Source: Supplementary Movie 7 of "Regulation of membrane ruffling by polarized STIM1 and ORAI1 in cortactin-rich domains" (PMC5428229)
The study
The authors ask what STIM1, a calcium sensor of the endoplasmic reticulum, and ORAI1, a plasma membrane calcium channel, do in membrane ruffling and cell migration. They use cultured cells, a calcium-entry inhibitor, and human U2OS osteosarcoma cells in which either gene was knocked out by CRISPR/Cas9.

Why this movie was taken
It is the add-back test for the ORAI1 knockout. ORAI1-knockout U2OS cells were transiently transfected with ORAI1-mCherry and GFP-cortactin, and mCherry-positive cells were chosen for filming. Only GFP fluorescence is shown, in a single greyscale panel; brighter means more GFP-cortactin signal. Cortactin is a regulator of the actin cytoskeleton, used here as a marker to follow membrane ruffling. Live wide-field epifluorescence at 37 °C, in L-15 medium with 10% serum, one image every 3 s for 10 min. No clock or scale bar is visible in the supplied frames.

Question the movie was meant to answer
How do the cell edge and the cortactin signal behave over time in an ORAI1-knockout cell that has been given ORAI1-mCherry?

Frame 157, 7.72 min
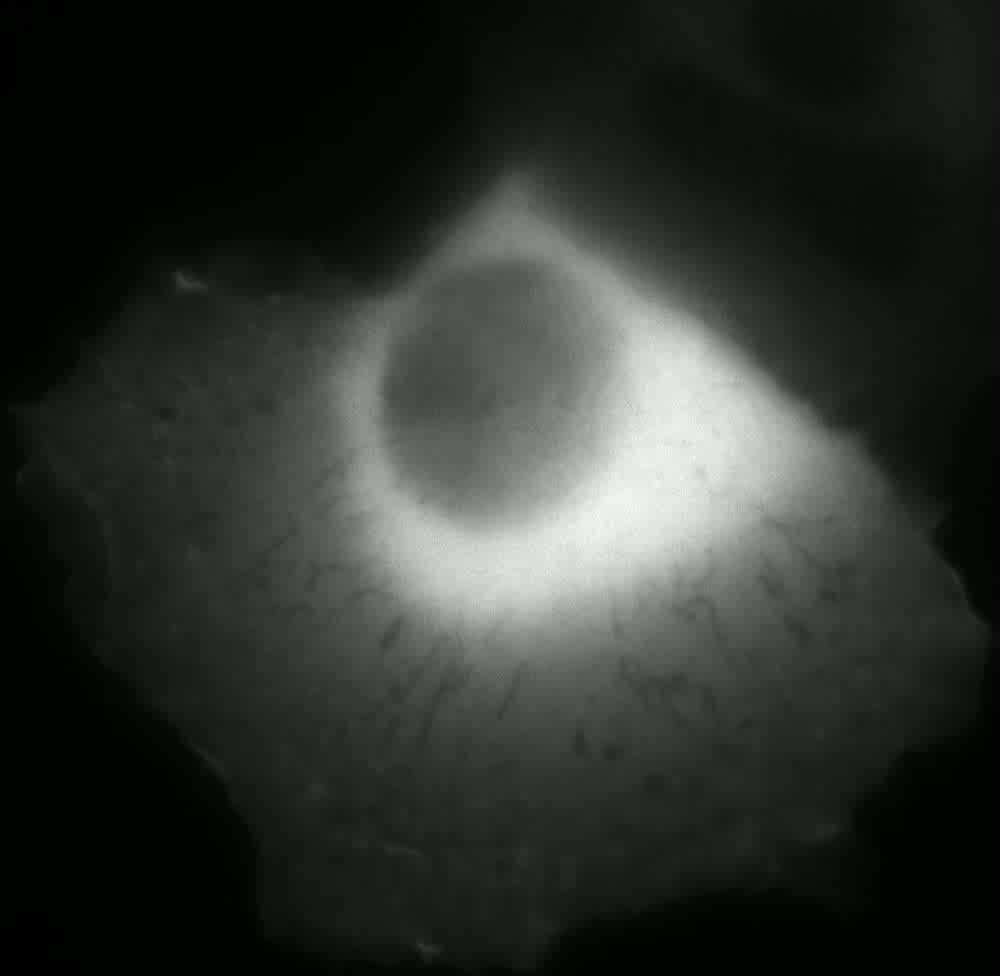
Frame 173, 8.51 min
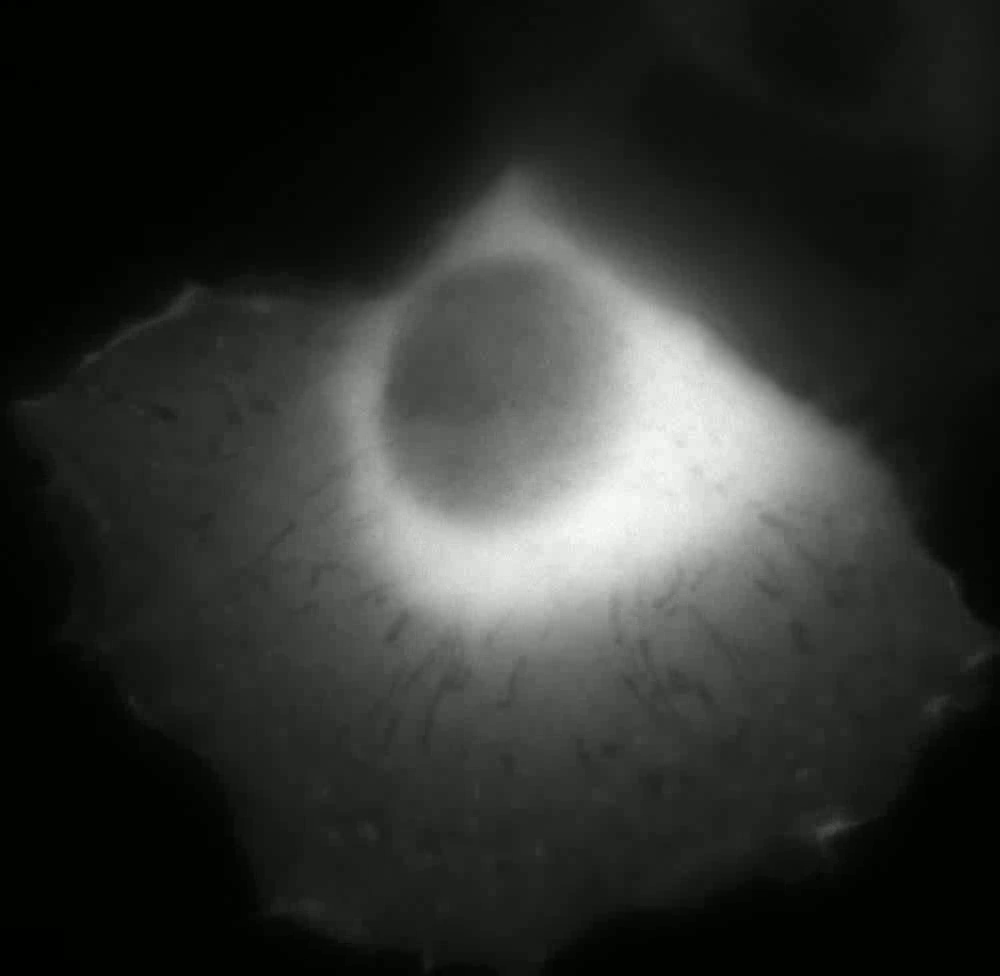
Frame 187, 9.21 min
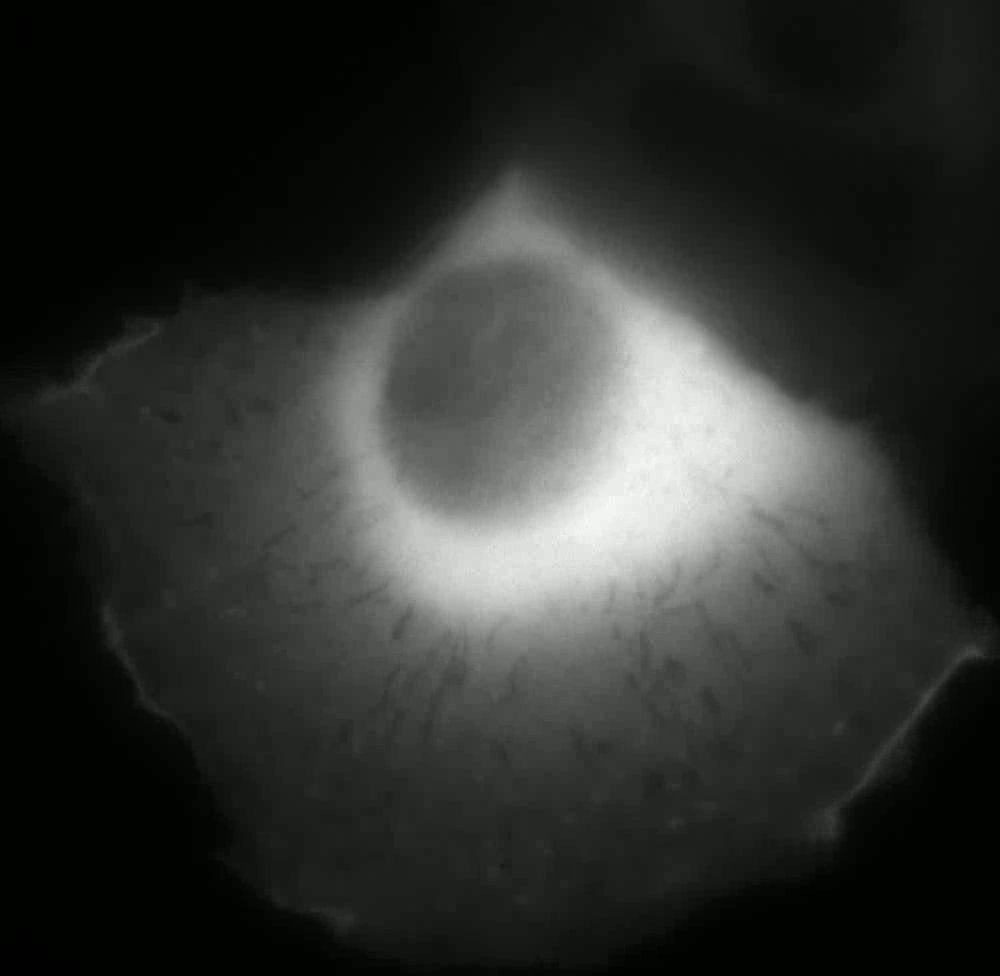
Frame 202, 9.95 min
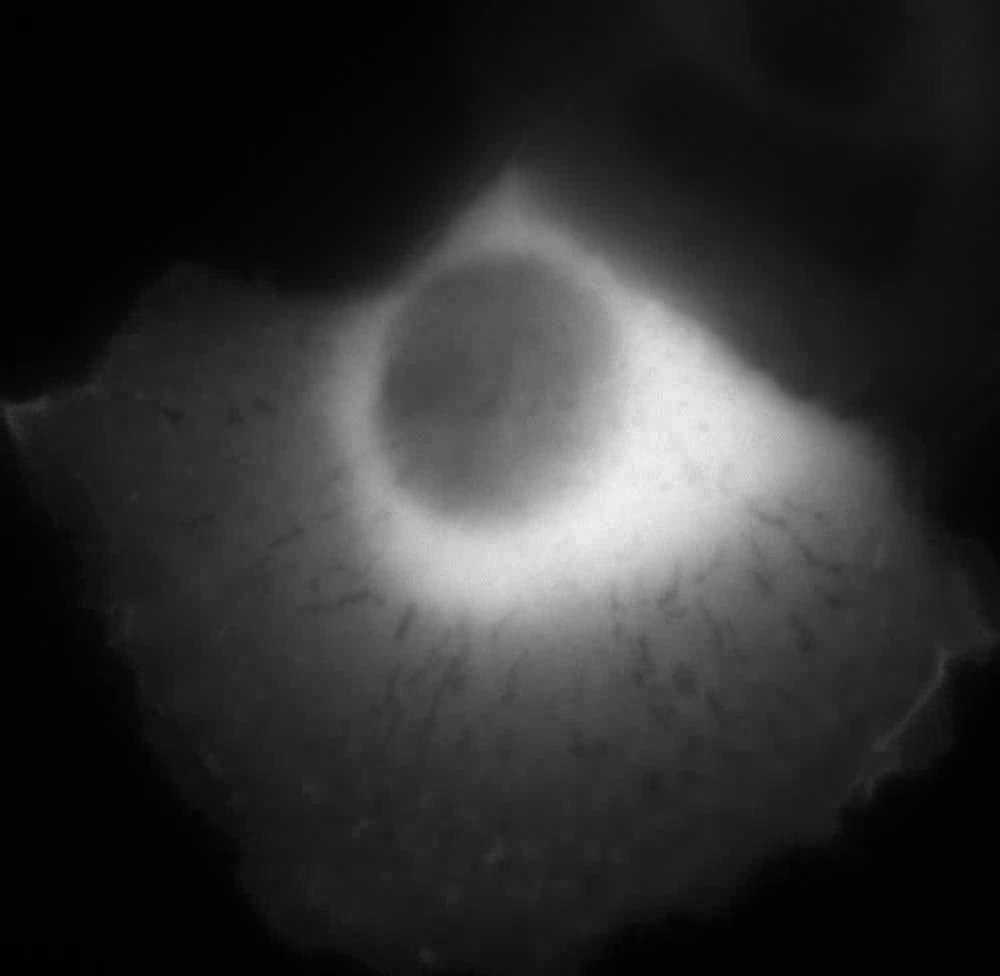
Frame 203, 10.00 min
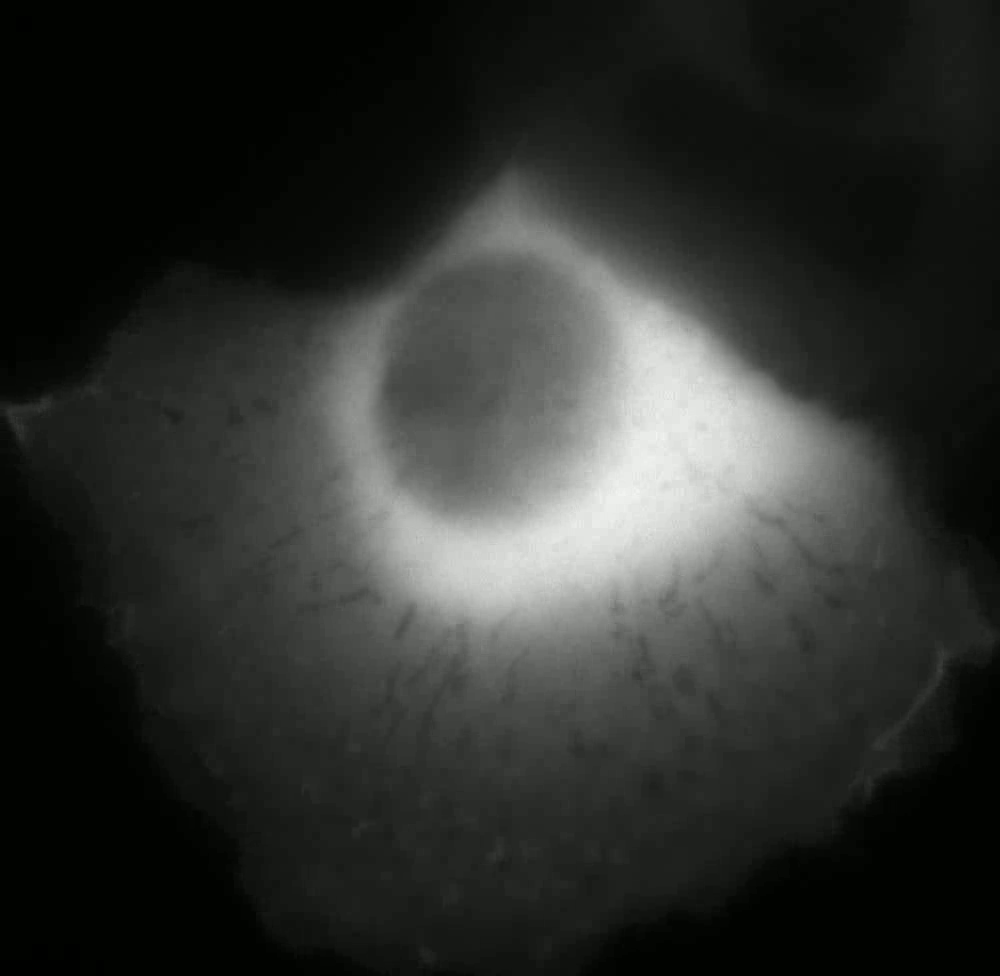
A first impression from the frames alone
Distant edges briefly share a retracted, cortactin-lined state, then protrude at about the same time. Seen in frames: at 8.81-9.21 min separated margins look straight or concave and carry cortactin lines together. By 9.70-10.00 min dim membrane has spread beyond several of them and the lines have weakened or broken. Other ruffle-poor moments are visible near 2.82-3.12 and 6.78-7.13 min. The notes stress local control, so this points to an additional cell-wide influence. Inference: membrane tension, contractility or a global calcium change could synchronise edges. Coincidence among independently cycling regions, or a focus change, is also possible, and calcium was not imaged.

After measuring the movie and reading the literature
No sign that distant cell edges move together
Late in the movie several separate edges of one cell carry bright cortactin lines at once, but only one of the four lined stretches then clearly pushes out, and nothing measured requires more than edges that cycle on their own and happen to overlap.

The cell has a broad, thin margin that repeatedly pushes out, pulls back and lights up with thin cortactin lines. The first reader noticed that near 9 minutes several distant stretches were pulled in and lined together, and that dim membrane had spread out by the end. The suggestion was a cell-wide influence. No calcium or tension was imaged, so any cause is untested, and this is one cell.

The first half is there. Lined perimeter reached 31% at 9.1 min against a median of 11%, when the average edge was at its innermost. Three of the four lined stretches had pulled back; the lobe top was nearly still. Focus-sensitive contrast was steady and drift about one pixel.

The second half mostly fails. Of four lined stretches, one clearly advanced afterwards (lower left, 21 px), the right flank gained 5 px, and left side and lobe top fell back. Unlined margin gained more than lined margin (7.6 against 1.3 px). That difference alone is not significant (p=0.14), although lined edges lagged in 18 of 20 windows of the movie. The margin as a whole did advance unusually widely in the last 48 s (54%), borderline against shifted sectors (p=0.045), in a window picked after seeing it.

Is the overlap unusual? Distant sectors share no velocity, and time-shifted sectors gave equally large growth bursts (p=0.54). An added common motion of 3-6 px was detected, so a strong, repeated synchroniser would have shown. Peak line coverage is less clear: p=0.05-0.33 with sectors as wide as the lines, but 0.01-0.08 with 10-degree sectors, which split single lines. Line signal also precedes growth (r=0.48, p=0.004). A weak single event therefore cannot be excluded. Four other movies, each able to reveal a 1 px common motion, showed no consistent synchrony; Movie 5 was borderline at one width.

What is firmly seen is local: in 10 of 10 sectors a line is bright while its own edge retracts, and that edge tends to advance about 90 s later. Retracting ruffles are known. The paper plots local rises and falls for this cell in Fig. 6d, as for its sister cells in Fig. 4. Synchronised and unsynchronised edges are both described in print.

A small opposite signal remains: while one stretch is lined, distant ones tend to advance (0.05-0.09). It was found afterwards, fades in the second half and may be bias; it recalls tension-mediated competition. Chance overlap of local cycles is the simplest account (about 80%).

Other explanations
1. Cell-wide synchroniser (tension, contractility, calcium), about 8%. For: line maximum and smallest radius coincide at 9 min; the small-p values listed above. Against: no velocity synchrony with a working control; 1 of 4 lined stretches clearly rebounds. Motion shared at under about 3 px, or a single weak event, is not excluded.
2. Compensation ('seesaw'): other edges advance while one is lined and retracting, about 9%. For: far-sector line-to-velocity correlation +0.05 to +0.09 (p 0.000-0.03 at four sector widths), stable to threshold, normalisation and leave-one-out. It would also explain the r=0.48. Against: very small, post hoc, not significant in the second half (p=0.13) or beyond 80 deg (p=0.065); velocity anticorrelation inconsistent (p_lo 0.03-0.37). A similar small value in nearly motionless cells suggests part may be bias.
3. Focus, brightness or compression artefact causing the line loss, about 3%. Against: steady organelle contrast, small drift, opposite movement in different sectors.

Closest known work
Nearest: PMC3914813 (passages opened): its introduction cites Machacek and Danuser for synchronised retraction and protrusion (I-state, one to two minutes) versus random bulges (V-state), and lateral waves in spreading cells. Same class of edge behaviour; a model without cortactin or ORAI1.
PMC5428229 (source; passages opened): same cell, local cycles, no test between edges.
PMC2581916 (passages opened): whole-perimeter velocity maps; uniform protrusion in one spreading phase, mixed modules in neighbouring edge regions later. Spreading fibroblasts.
PMC12752515 (passages opened): retracting lamellipodial ruffles under Rap2/RhoA control; cortactin as marker of dynamic lamellipodia. No synchrony test in those passages.
PMC4900667 (passages opened): membrane tension as long-range inhibitor of protrusion in neutrophils; nearest precedent for the seesaw.
Left as new: nothing established; only a negative test in one cell and the untested seesaw hint.

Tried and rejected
Velocity synchrony at sector widths 10, 15, 20, 30 deg and thresholds 12, 15, 20: none. Whole-margin line signal against growth in the next 48 s (r=0.48, p=0.004): not taken as support because it was one of seven statistics and the event's growth came mostly from unlined stretches. Lined against unlined displacement at the event: direction reported, but p=0.14, so not used as proof. First drift estimate unreliable, replaced. A check failed after the segmentation check; rerun in 21. Movie 8 tracing failed. Radial rays suit elongated or concave cells poorly, and bright inner edges contaminate line maps in Movies 3-5, so those line tests are weak.

